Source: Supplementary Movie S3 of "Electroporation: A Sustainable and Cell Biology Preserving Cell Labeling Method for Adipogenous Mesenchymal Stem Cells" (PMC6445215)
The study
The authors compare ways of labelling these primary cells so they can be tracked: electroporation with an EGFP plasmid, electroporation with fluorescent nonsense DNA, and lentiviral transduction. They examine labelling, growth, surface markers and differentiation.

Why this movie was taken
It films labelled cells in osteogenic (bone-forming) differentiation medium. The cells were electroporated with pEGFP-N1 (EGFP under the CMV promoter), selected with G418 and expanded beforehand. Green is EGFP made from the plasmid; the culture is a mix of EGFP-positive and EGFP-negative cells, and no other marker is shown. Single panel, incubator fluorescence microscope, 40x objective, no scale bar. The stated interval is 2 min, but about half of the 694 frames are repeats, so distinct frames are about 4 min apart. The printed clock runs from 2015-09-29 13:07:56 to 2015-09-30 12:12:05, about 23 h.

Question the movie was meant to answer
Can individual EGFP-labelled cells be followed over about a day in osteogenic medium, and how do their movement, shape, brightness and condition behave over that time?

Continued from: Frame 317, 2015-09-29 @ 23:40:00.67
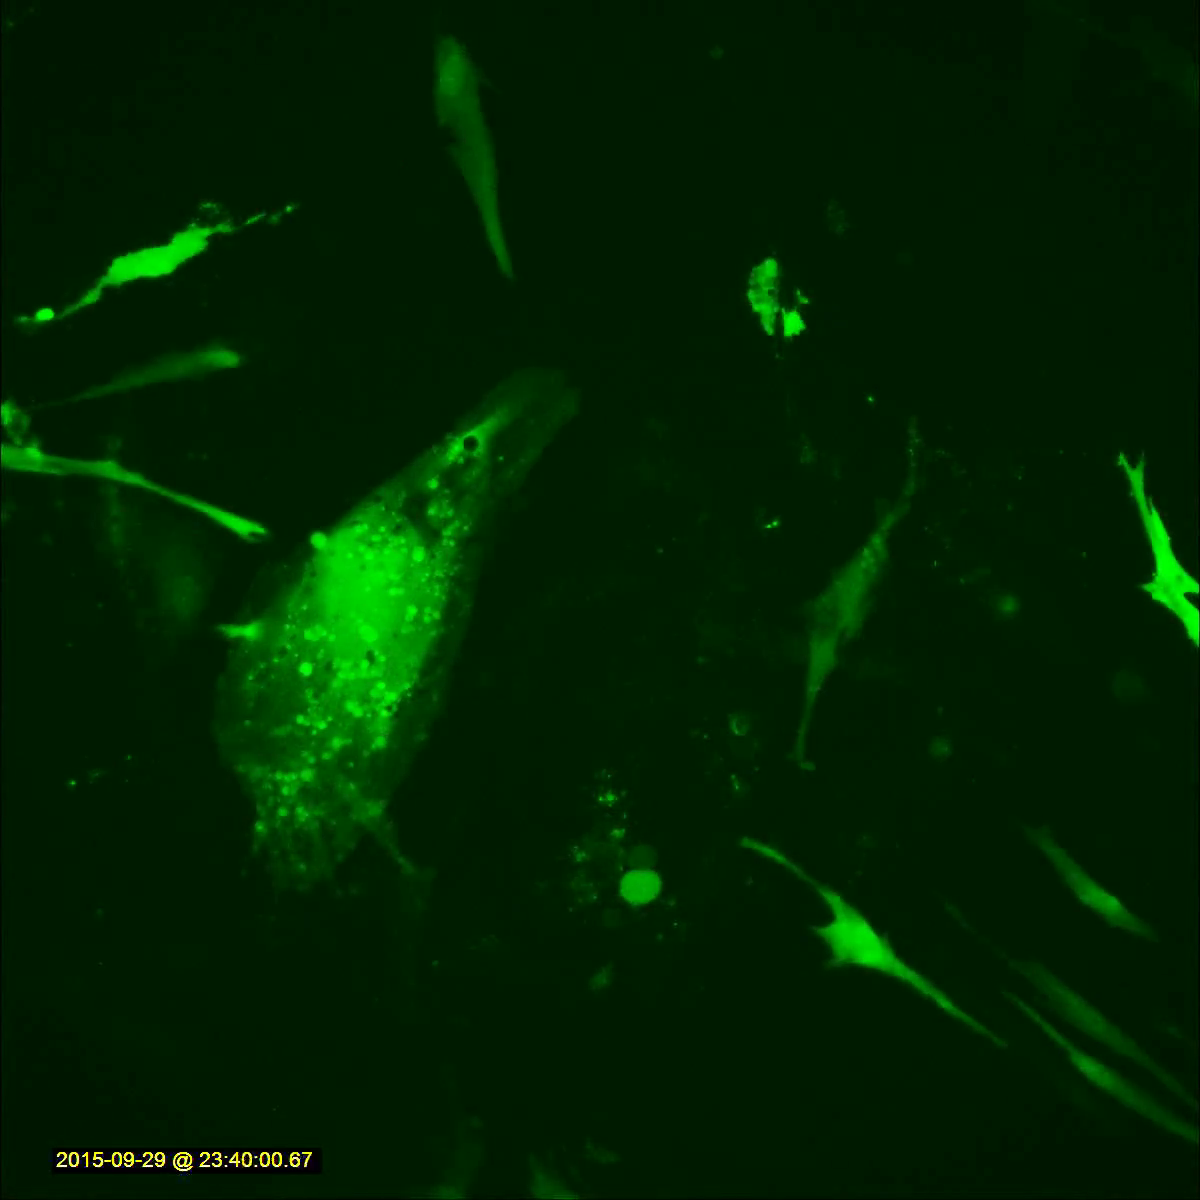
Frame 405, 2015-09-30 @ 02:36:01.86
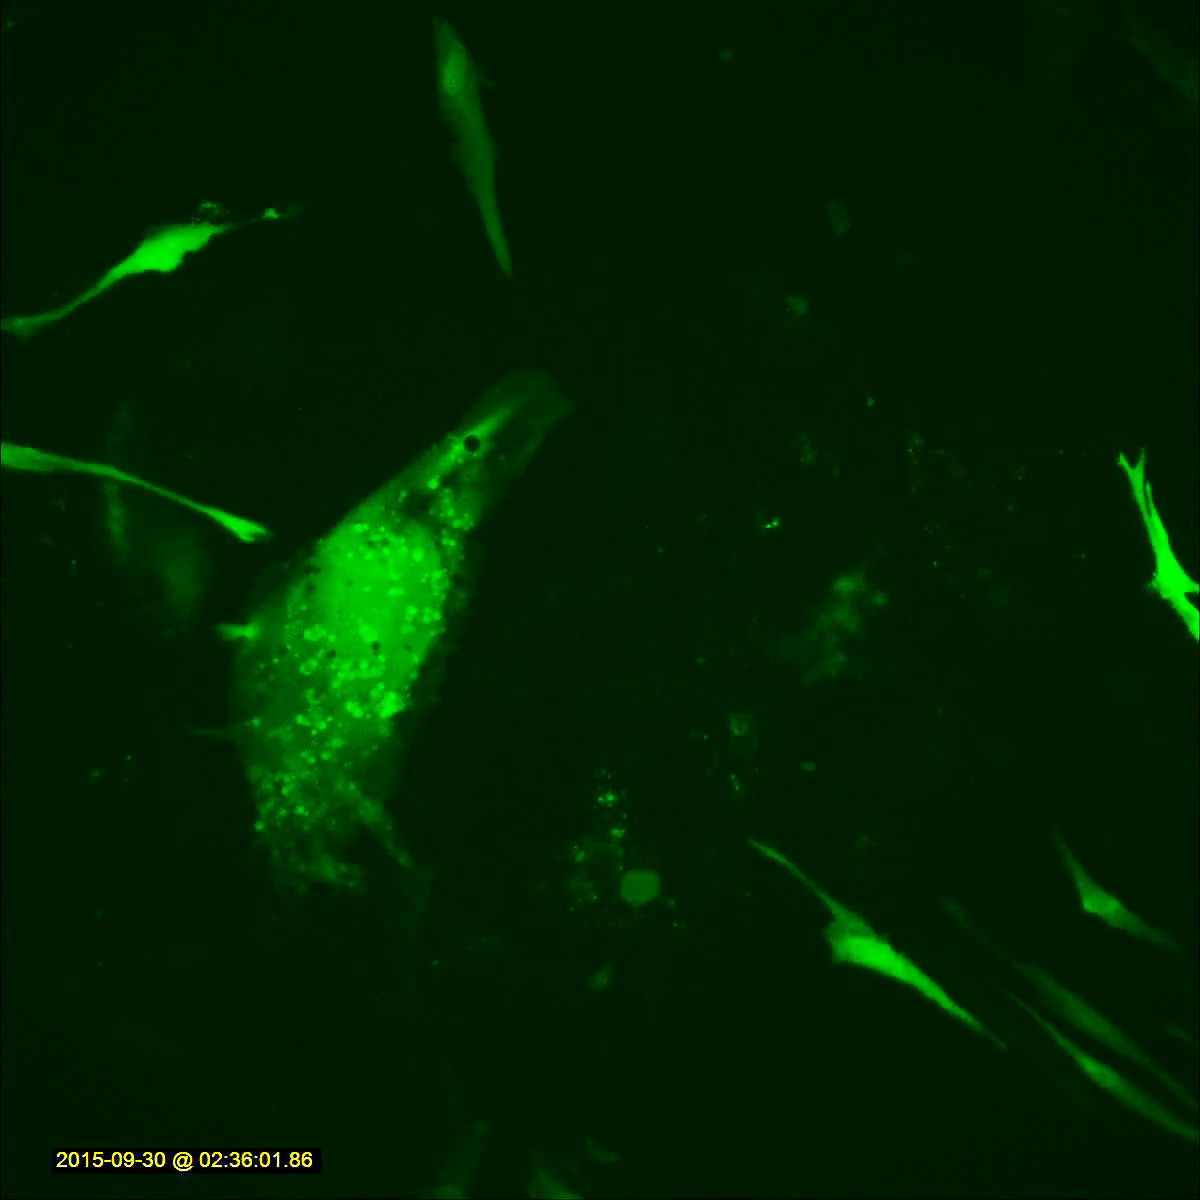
More labelled cells die by contracting first and losing EGFP later. The slender cell above the giant cell's left-hand spindle collapses between 00:20 and 00:28 into a compact bright body, holds its EGFP for almost two hours, and loses nearly all of it between 02:20 and 02:28. The surviving granular spindle collapses between 01:00 and 01:08, trailing a thin fibre, turns ragged after about 02:00, and is only a dim ghost by 02:36. Actomyosin contraction probably tears such cells off their adhesions and concentrates their EGFP before the membrane fails. The upper pair finishes the same sequence, its first lobe dimming abruptly by 23:48 and its partner by 01:08, and the rounded body at the left edge empties by 00:52. In contrast, the dead vacuolated cell's last sphere keeps dimming gradually, suggesting slow leakage.

I flagged the bright upper-left spindle as perhaps next to die, but it recovers. The thin, lumpy process at its lower end fills in, the bead on it disappears or is absorbed between 00:32 and 00:36, and by 01:40 the process is smooth, continuous and ends in a spread foot. Retraction and beading are therefore not always terminal.

The giant cell survives, but its lower left margin draws in, leaving a fine strand that is probably a retraction fibre. The bright lower spindle loses its side spikes and becomes smoother.

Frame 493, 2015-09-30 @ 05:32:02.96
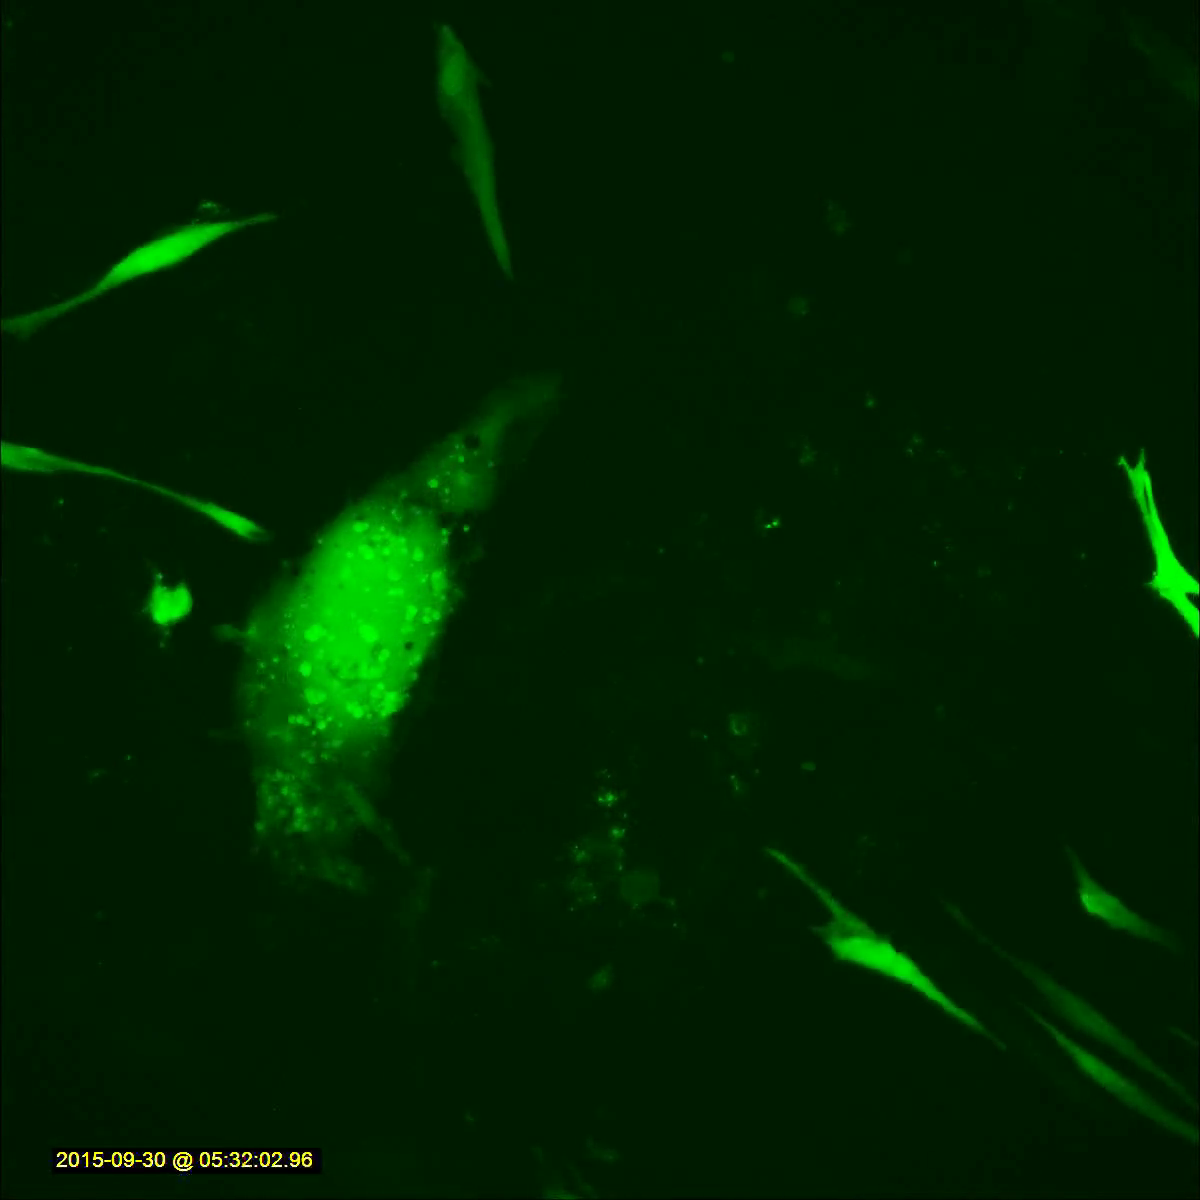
The giant cell, anchored all day, is now contracting. Its centre brightens gradually from about 03:00; then, between 05:00 and 05:32, its tip narrows, its upper shoulder pulls in and its left-hand spike dims, with a few granules stranded at the margin. The EGFP summed over the whole cell stays within about 2% throughout, so cytoplasm is being packed into a thicker central mound, probably as actomyosin tension overcomes peripheral adhesions, without net gain or leakage of EGFP. Earlier deaths began this way, but the upper-left spindle shows that retraction can reverse. That spindle keeps recovering, its beaded far end now a smooth, continuous process.

The very faint, spread cell left of the giant cell collapses within a single 4-minute step, by 04:04, into a compact, bright body with short residual fibres. So sudden a collapse suggests that contraction was already built up and the adhesions gave way together. Mitotic rounding could look similar, but it is usually slower, and the body stays ragged and produces no visible daughters over the next 90 minutes, so dying contraction is likelier.

The granular spindle's ghost all but vanishes by 03:08, while the last sphere keeps fading slowly, consistent with gradual leakage.

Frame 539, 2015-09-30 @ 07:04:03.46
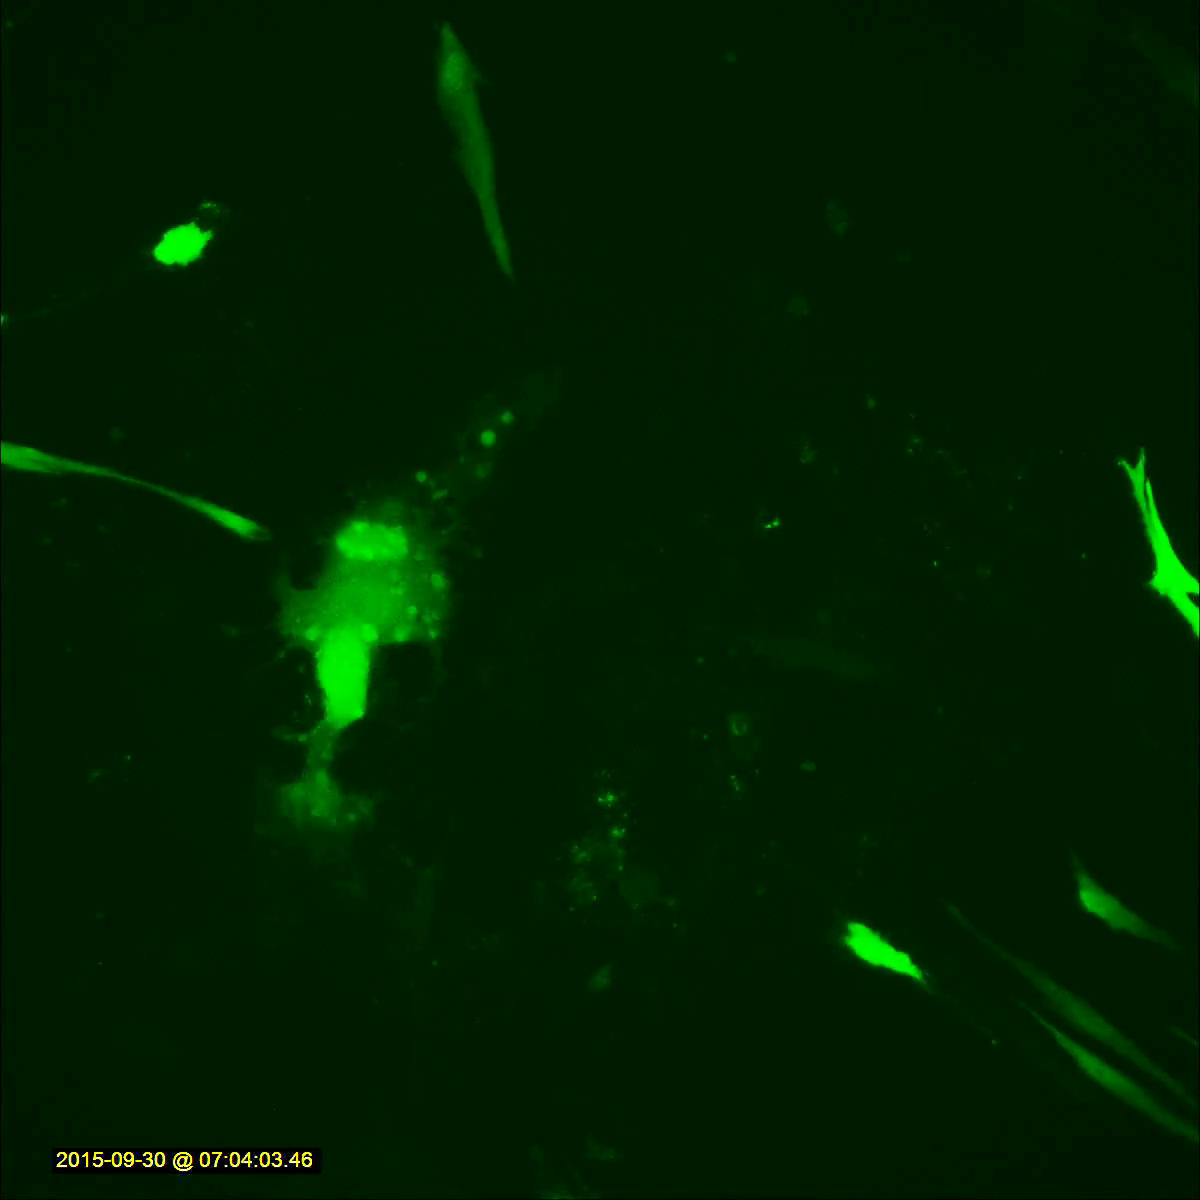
The giant cell's contraction has become terminal collapse. A notch opens in its lower right margin by 06:04, and by 06:36 its body is drawn into a bright upper mass and a thin neck, with concave edges and fine fibres where adhesions probably still hold. Between 06:48 and 07:04 most of the upper mass dims abruptly while a bright cap and the thickened neck keep their EGFP. The membrane has probably failed over part of the cell, leaving the other parts as sealed compartments or trapped, dense cytoplasm. Round bodies now bead its fading tip.

The compact cell to its left drops to a faint haze between 05:48 and 06:04, supporting death rather than mitosis.

The upper-left spindle's recovery was only temporary: it collapses into a bright, ragged body between 06:20 and 06:36. The bright lower spindle does the same between 06:36 and 06:48. Both still hold EGFP, so their membranes may be intact, and mitotic rounding is not yet excluded. Other spindles keep their shape.

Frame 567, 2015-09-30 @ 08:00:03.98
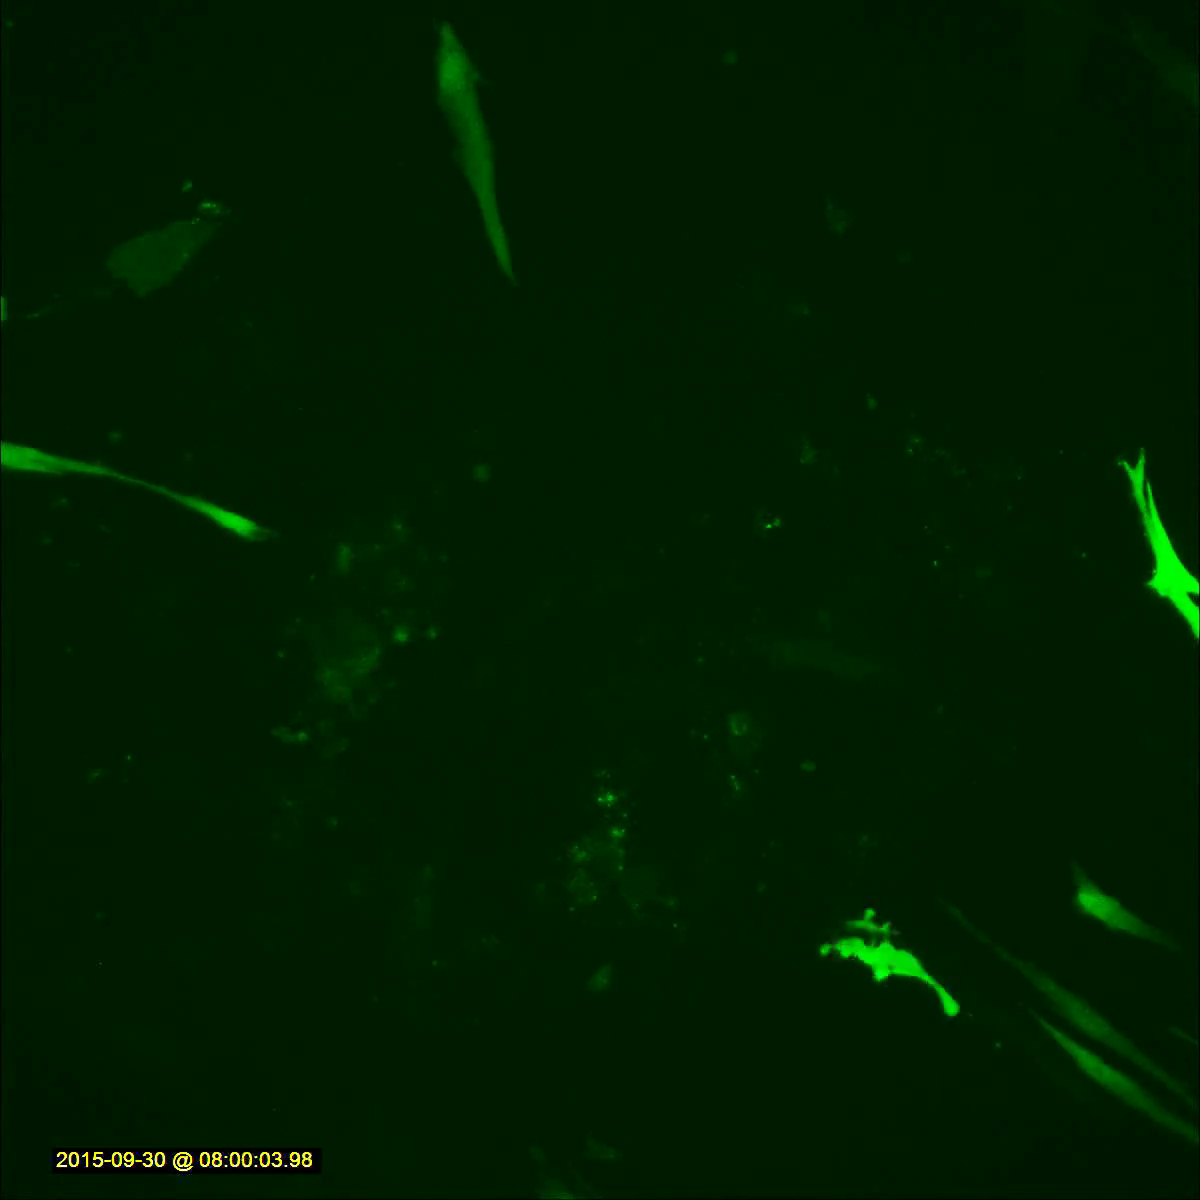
The giant cell has lost its soluble EGFP, completing its death. Its cap, middle and neck fade together, steeply until about 07:24 and then more slowly, leaving a faint haze and a few puncta by 08:00. That decay fits a permeabilised cell whose cytoplasm drains out, fastest while the gradient is steep. The cap and neck were therefore probably dense, slow-draining cytoplasm rather than the sealed compartments I suggested. The remaining puncta may be sealed blebs or lysosome-like granules. The adjacent spindle keeps its EGFP, so bleaching or a lamp change is unlikely.

The upper-left spindle was dying, not dividing: its compact body turns lobed by 07:16, then dims sharply by 07:24 around a dark hole. It ends as a smooth ghost larger than the contracted body, probably because it swelled or relaxed once the membrane failed.

The bright lower spindle is at an earlier stage. It turns ragged by 07:24, and between 07:48 and 08:00 pushes out round lobes and a bulb-tipped arm while still bright, so blebbing death now fits better than mitosis.

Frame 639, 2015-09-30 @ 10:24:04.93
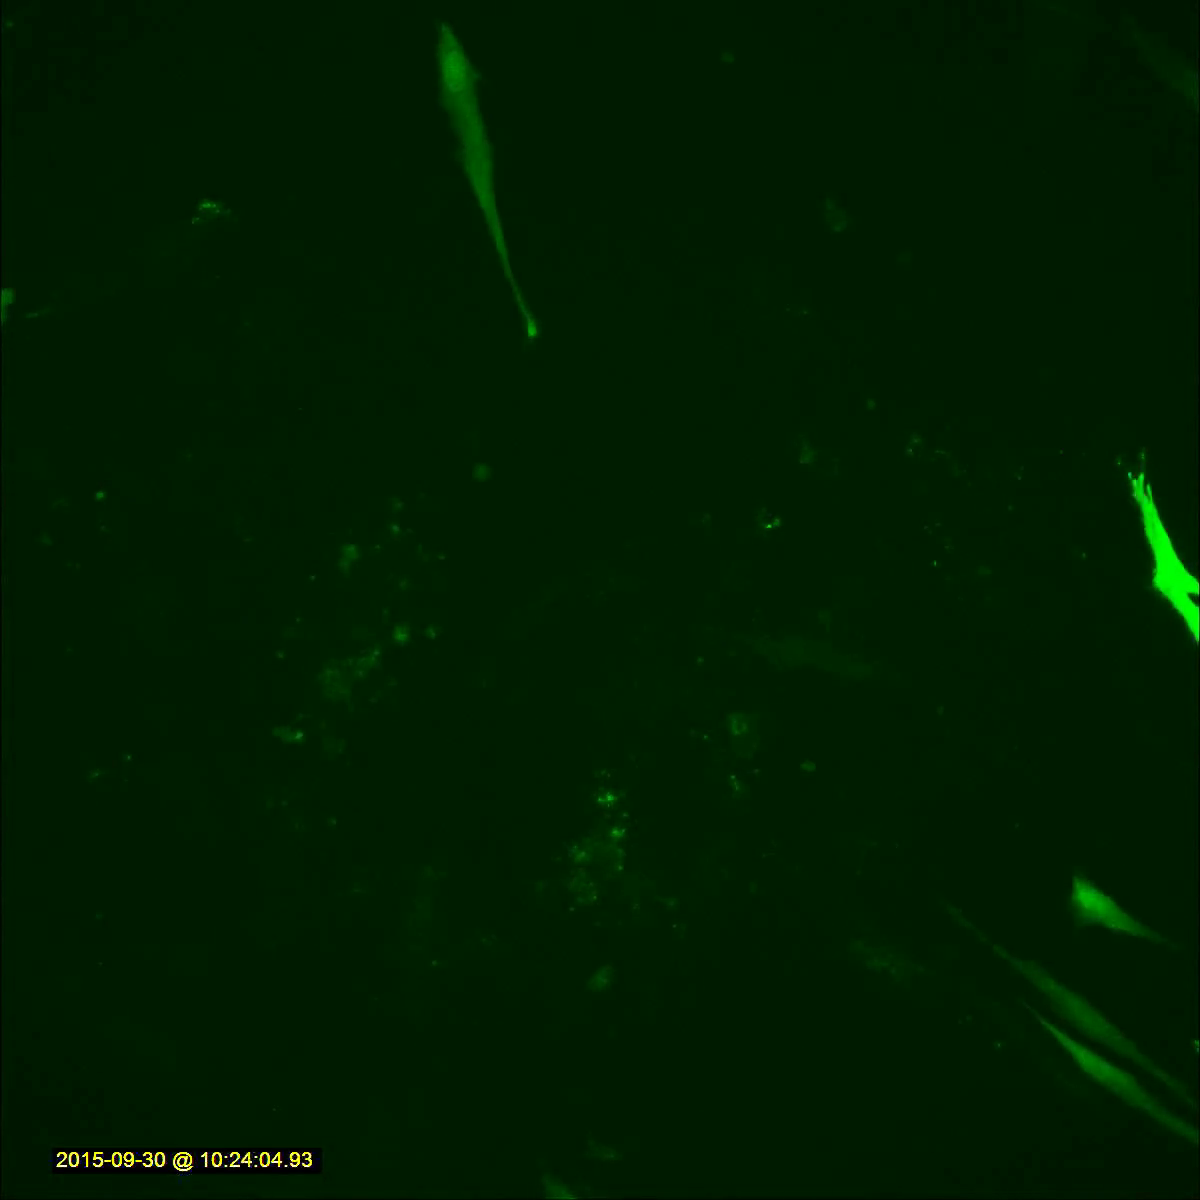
Labelled cells keep dying one by one, but a few survivors still remodel. The blebbing lower spindle completes its death: at 08:04 its lobes merge into a smoother, swollen body, and by 08:12 nearly all its EGFP is gone, leaving a faint haze that then barely changes. Swelling followed by membrane rupture probably released its soluble EGFP, since neighbouring spindles keep theirs.

The long spindle at the left edge, beside the giant cell's remains, is smooth at 08:12, contracts at its tip by 08:16 and strands beads along its former path by 08:20. By 08:32 it has pulled into two pieces. The part at the field edge empties by 08:36, while the lobed fragment keeps its EGFP until about 08:48 and is a faint ghost by 09:04. Pieces that empty separately point to fragmentation and death, although part of the body lies out of view. The upper-left ghost fades gradually until about 09:36, consistent with slow leakage, and leaves only puncta.

In contrast, the upper spindle steadily lengthens its lower process from about 08:20, which thins behind a bright tip while the body stays put, probably protrusion anchored by a new adhesion. The very bright right-edge cell keeps its shape until 10:20, then pulls the cytoplasm out of its forked tips by 10:24, leaving beads: retraction, or perhaps early breakdown.

